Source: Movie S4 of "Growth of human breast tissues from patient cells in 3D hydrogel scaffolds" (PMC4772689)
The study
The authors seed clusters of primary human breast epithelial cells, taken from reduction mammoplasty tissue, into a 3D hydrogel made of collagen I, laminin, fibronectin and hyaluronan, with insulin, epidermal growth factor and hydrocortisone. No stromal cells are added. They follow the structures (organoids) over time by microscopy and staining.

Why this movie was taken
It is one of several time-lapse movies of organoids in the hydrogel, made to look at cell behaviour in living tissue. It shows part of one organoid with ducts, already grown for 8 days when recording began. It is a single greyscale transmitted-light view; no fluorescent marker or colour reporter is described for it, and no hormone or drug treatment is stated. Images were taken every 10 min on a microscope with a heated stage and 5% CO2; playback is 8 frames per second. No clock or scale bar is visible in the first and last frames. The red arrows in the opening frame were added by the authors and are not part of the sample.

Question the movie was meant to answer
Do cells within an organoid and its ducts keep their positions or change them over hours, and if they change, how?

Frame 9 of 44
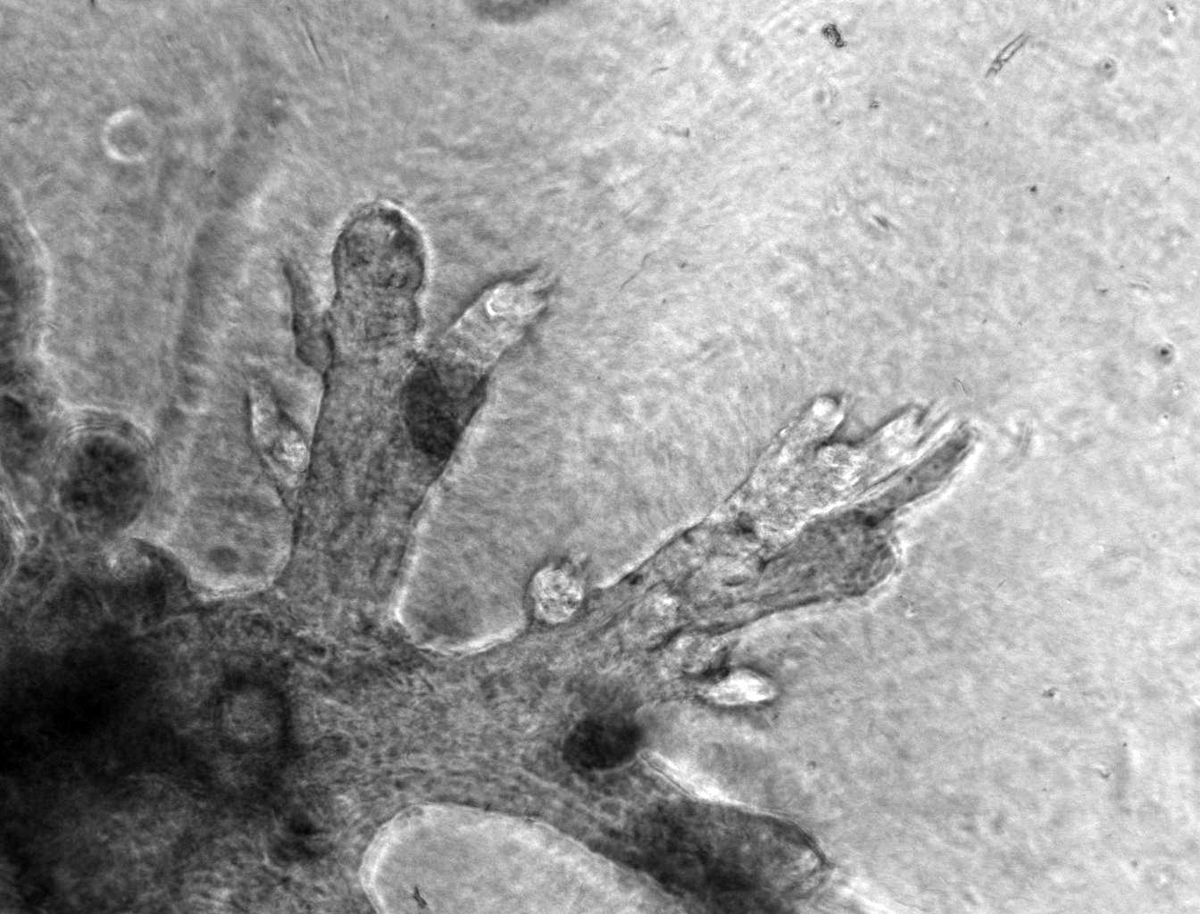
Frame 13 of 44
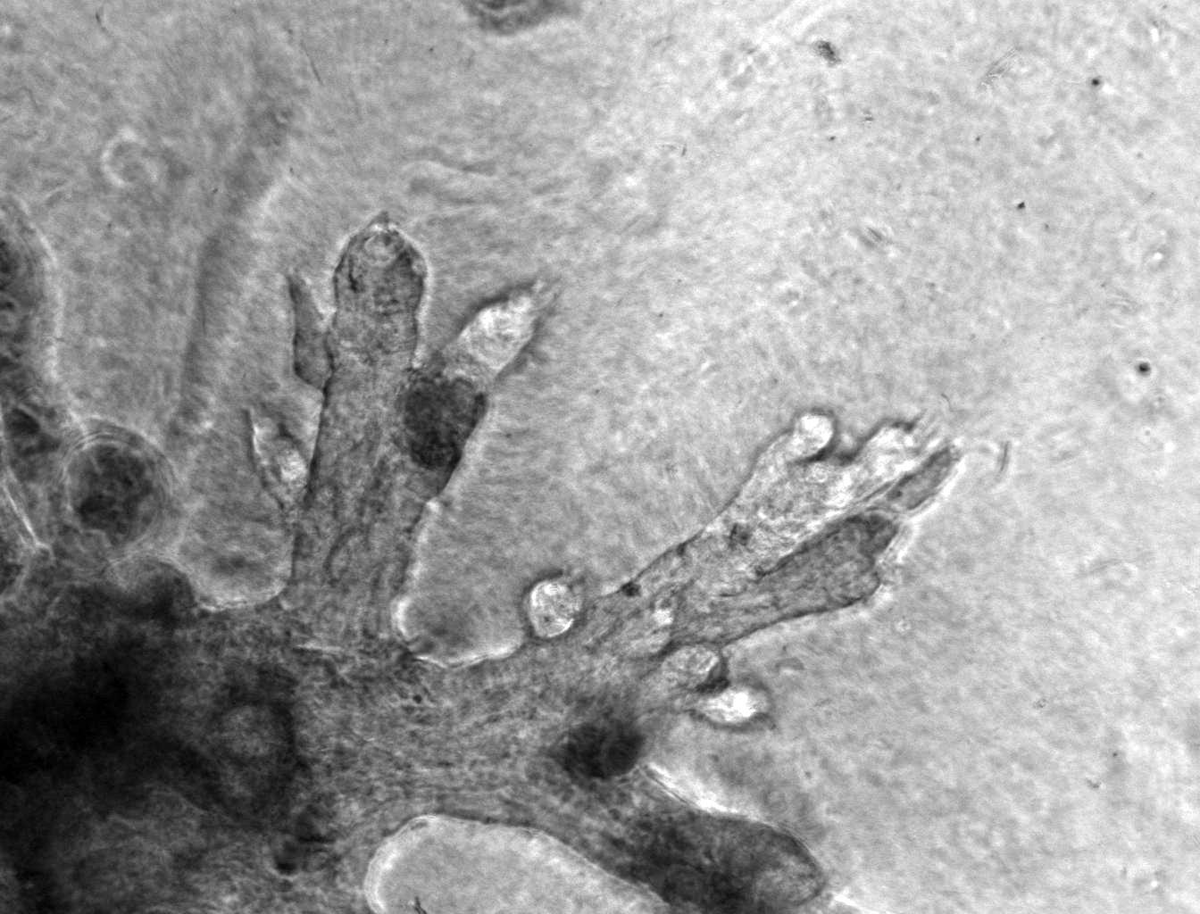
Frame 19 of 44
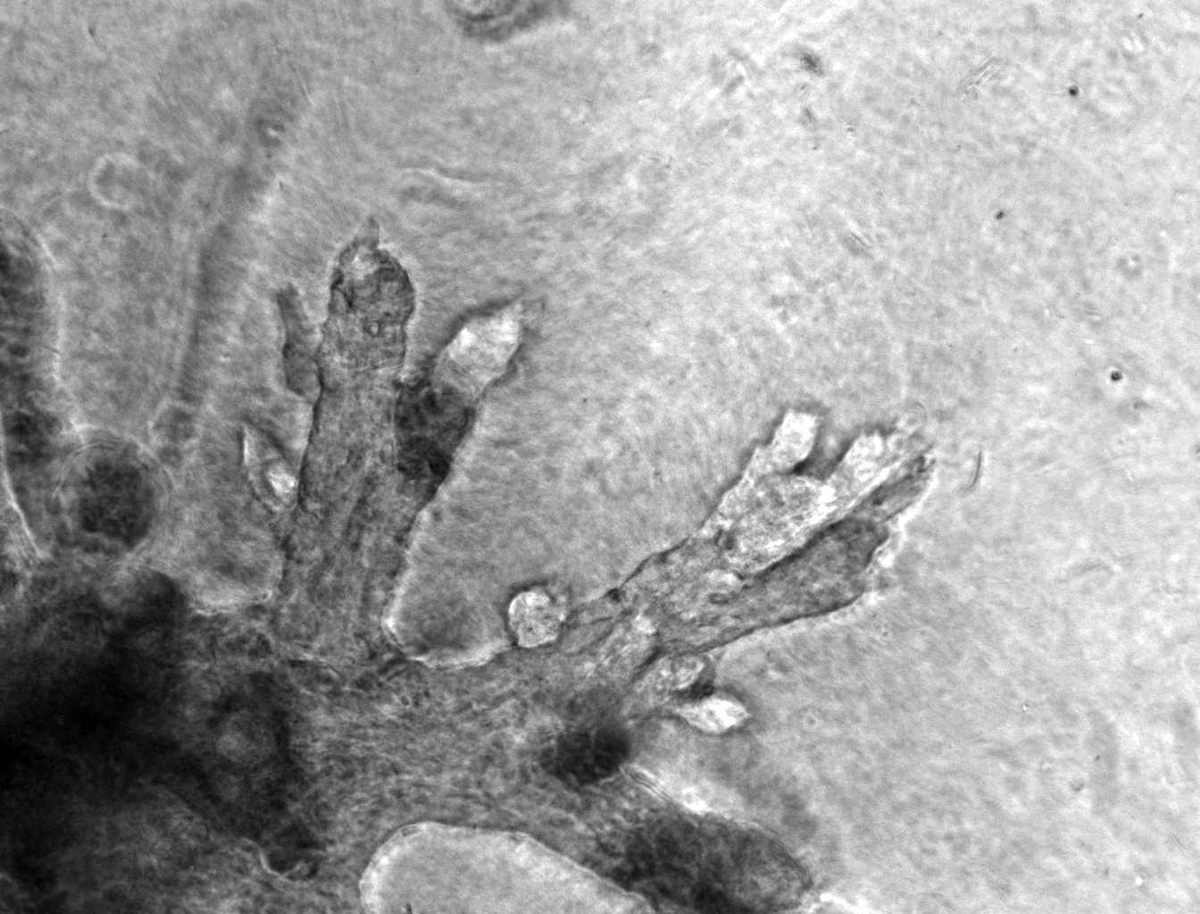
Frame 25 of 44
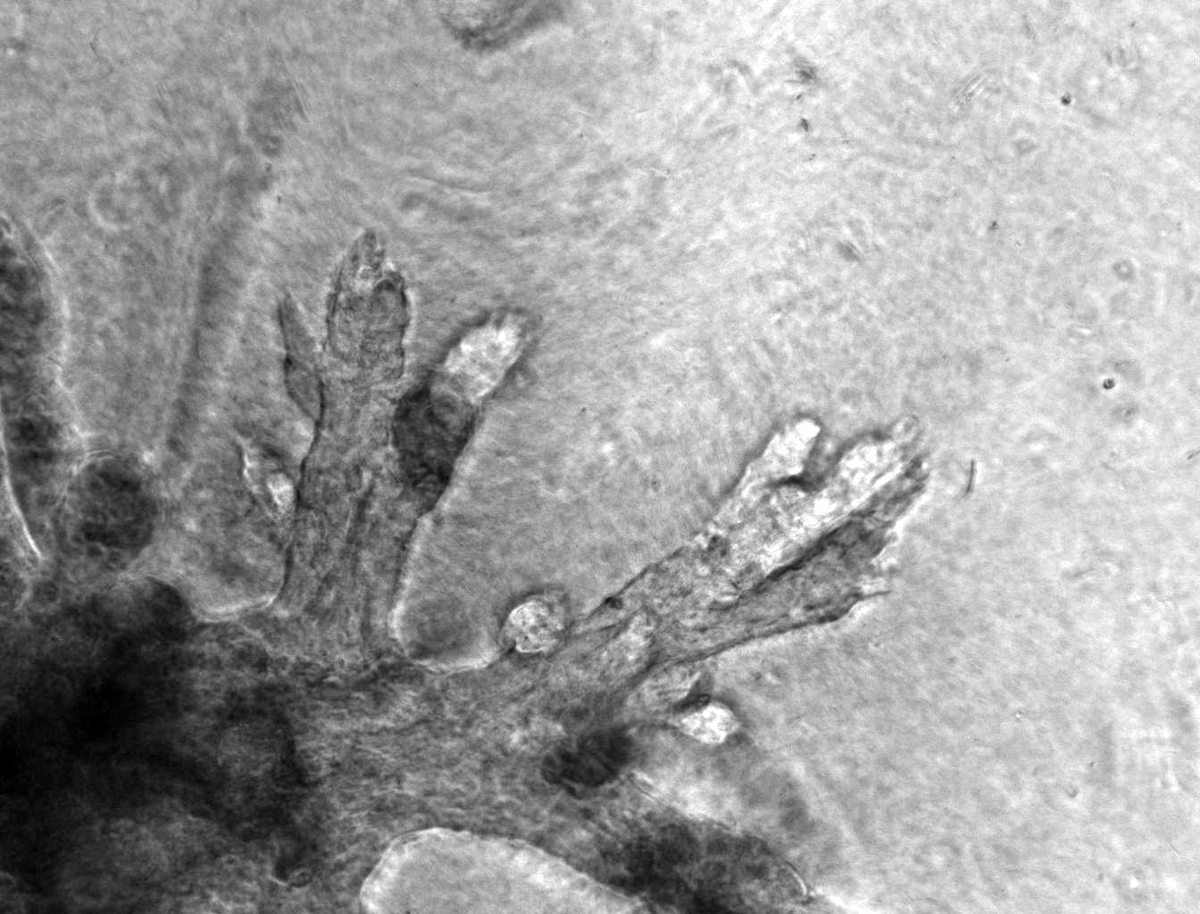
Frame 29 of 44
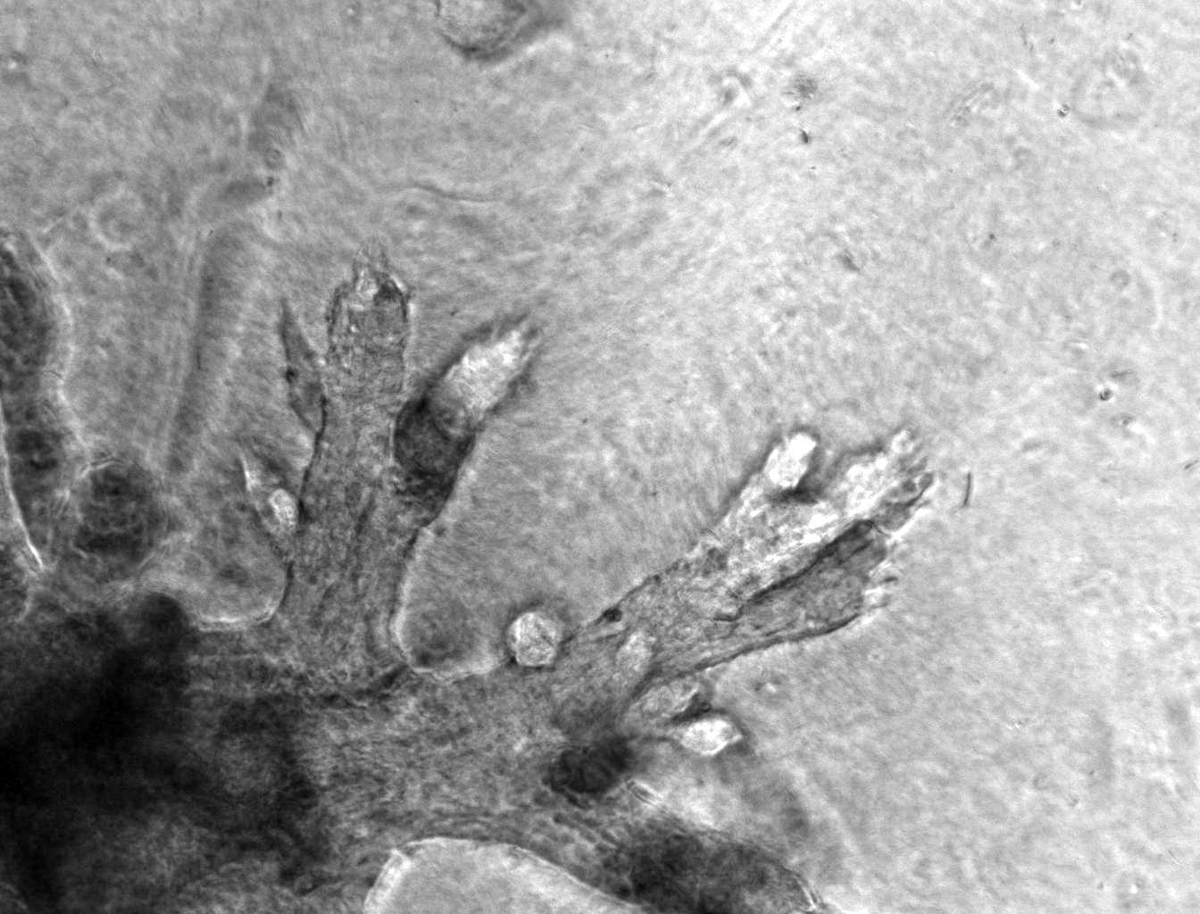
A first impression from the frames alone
Two collective streams follow the arrows but have no visible outlet. The tissue grain slides toward the base in the first duct and toward the splayed duct in the base, past slower margins and gel. It nearly stands still at the corner between them. In the splayed duct two dark spots keep almost the same spacing, if anything slightly closer, and the duct does not lengthen. If cells really arrive at its root, conservation of tissue requires them to pile up, compact, leave the focal plane, or return in another layer. Inference: a return flow at another depth or along the margins, i.e. a circulating tissue rather than one-way traffic between ducts. The arrows alone suggest one-way transfer.

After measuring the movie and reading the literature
Cell stream turns a corner, then slows
In one lab-grown human breast organoid, cells slide down one duct and around a corner into the shared base, both streams slow after about three hours, and only about a third of the speed is left where the next duct begins, with no return flow seen in the plane of view.

What cannot be tested comes first. This is one junction in one transmitted-light movie, without depth or labelled cells, so neither a hidden return flow nor the fate of any cell can be decided here.

The first eight frames are a frozen picture with arrows; the real record is about 5.8 h. The gel drifts and contracts by 5-6 %, as in related organoids (PMC8115695), and I removed this before measuring tissue.

Both streams are real. The middle of the first duct slides toward the base at 0.8-1.0 px per frame past slower margins, without reversing. The base slides right at 0.7-0.8. Beyond it, motion drops to 0.27 at the right of the base and 0.17 at the root of the splayed duct. Its two dark spots keep nearly the same spacing. An artificial shift is recovered there, so the method is not blind.

Two parts of the first reading change. The corner is not still: in frames 9-26 the grain turns it continuously, and later it does not. And "no outlet" is too strong. Measured against the gel right beside the junction, the root and splayed duct still move at 0.2-0.3 px per frame, about a third of the base, and the lower-right branch at about 0.5. The answer depends on the reference.

My own first draft also changes. I had claimed that the base stops while the duct runs on. With local gel subtracted, the base falls from 1.35 to 0.42 near frame 25 (p = 0.027) and the duct from 1.01 to 0.43 near frame 26 (p = 0.12). They slow together, and the base recovers a little near the end. A gate at the junction is not supported.

Return flow in the plane is not seen: 1 of 175 duct windows runs backward on average. Small brightness changes could mean crowding at the foot, but the base and root do not change steadily and focus could do the same.

The plain explanation is collective migration along branches that loses speed where the tissue widens and divides. PMC10903482 shows such migration and crowding with tracked nuclei, but with reversals about every 108 min and cells confined to one branch. PMC10300433 shows flow reduced at a new branch point in mouse. What is left as new is small: one case in which duct and base move, turn and slow together.

The source paper names the migration from one duct into another in the movie legend. I found no measurement of it in the passages, Figs 2 and 4, or Figures S8 and S9. The other movies show no comparable junction, so repetition is untested.

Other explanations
(a) Circulation with return at another depth or along the margins (first reader), about 8 %. In plane it fails: 1 of 175 duct windows has time-mean reverse flow beyond 0.2 px/frame; by thirds 6, 3 and 2 of 175, against 152, 157 and 81 moving inward above 0.3. Other depths untested.
(b) One-way transfer into the splayed duct (authors' arrows), about 15 %. For: the corner turn, and 0.2-0.3 px/frame at root and splayed duct with local gel. Against: near zero with the affine reference, spots nearly fixed and drifting slightly toward the root, no lengthening by eye.
(c) Drainage into the dark lower-right branch, about 15 %. For: a steady 0.2-0.8 px/frame at its root. Against: its far part is near zero, out of focus.
(d) Rigid drift, tilt or gel contraction alone, about 2 %. Against: early speed across the duct is 1.37 px/frame mid-duct and 0.24-0.41 at the edges.

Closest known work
PMC10903482 (opened), nearest: human mammary organoids in collagen, tracked nuclei. Same: collective axial flow, crowding that halts it. Differs: reversals every 108 min on average, jamming at tips, cells confined to one branch, branches unsynchronised. Left as new: one case of a duct stream turning into a shared base and slowing with it.
PMC8115695 (opened): back-and-forth motion with gel contraction; explains the gel shrinkage.
PMC10300433 (opened): mouse embryonic gland; flow from tip to trailing duct, reduced when branch-point cells slow during bifurcation.
PMC5688140 (abstract only): collective migration in tubes.

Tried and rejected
Base stops while duct runs on, i.e. a gate (my first draft): rejected, both slow by 2-3 fold once local gel is subtracted. Raw-pixel speeds (gel drift). A gel hair as control (lost, NCC 0.36). Return flow in plane (1 of 175 windows). Blindness of the method at the corner (injected shift). Lag-3 PIV (noisier; shows late rightward motion at base right in the middle of the movie). S5 as a calibrated control (gel fit poor; printed output of a check lost). Brightness as density (focus). In-plane flux sums use the affine reference and sparse lanes, so they are rough.

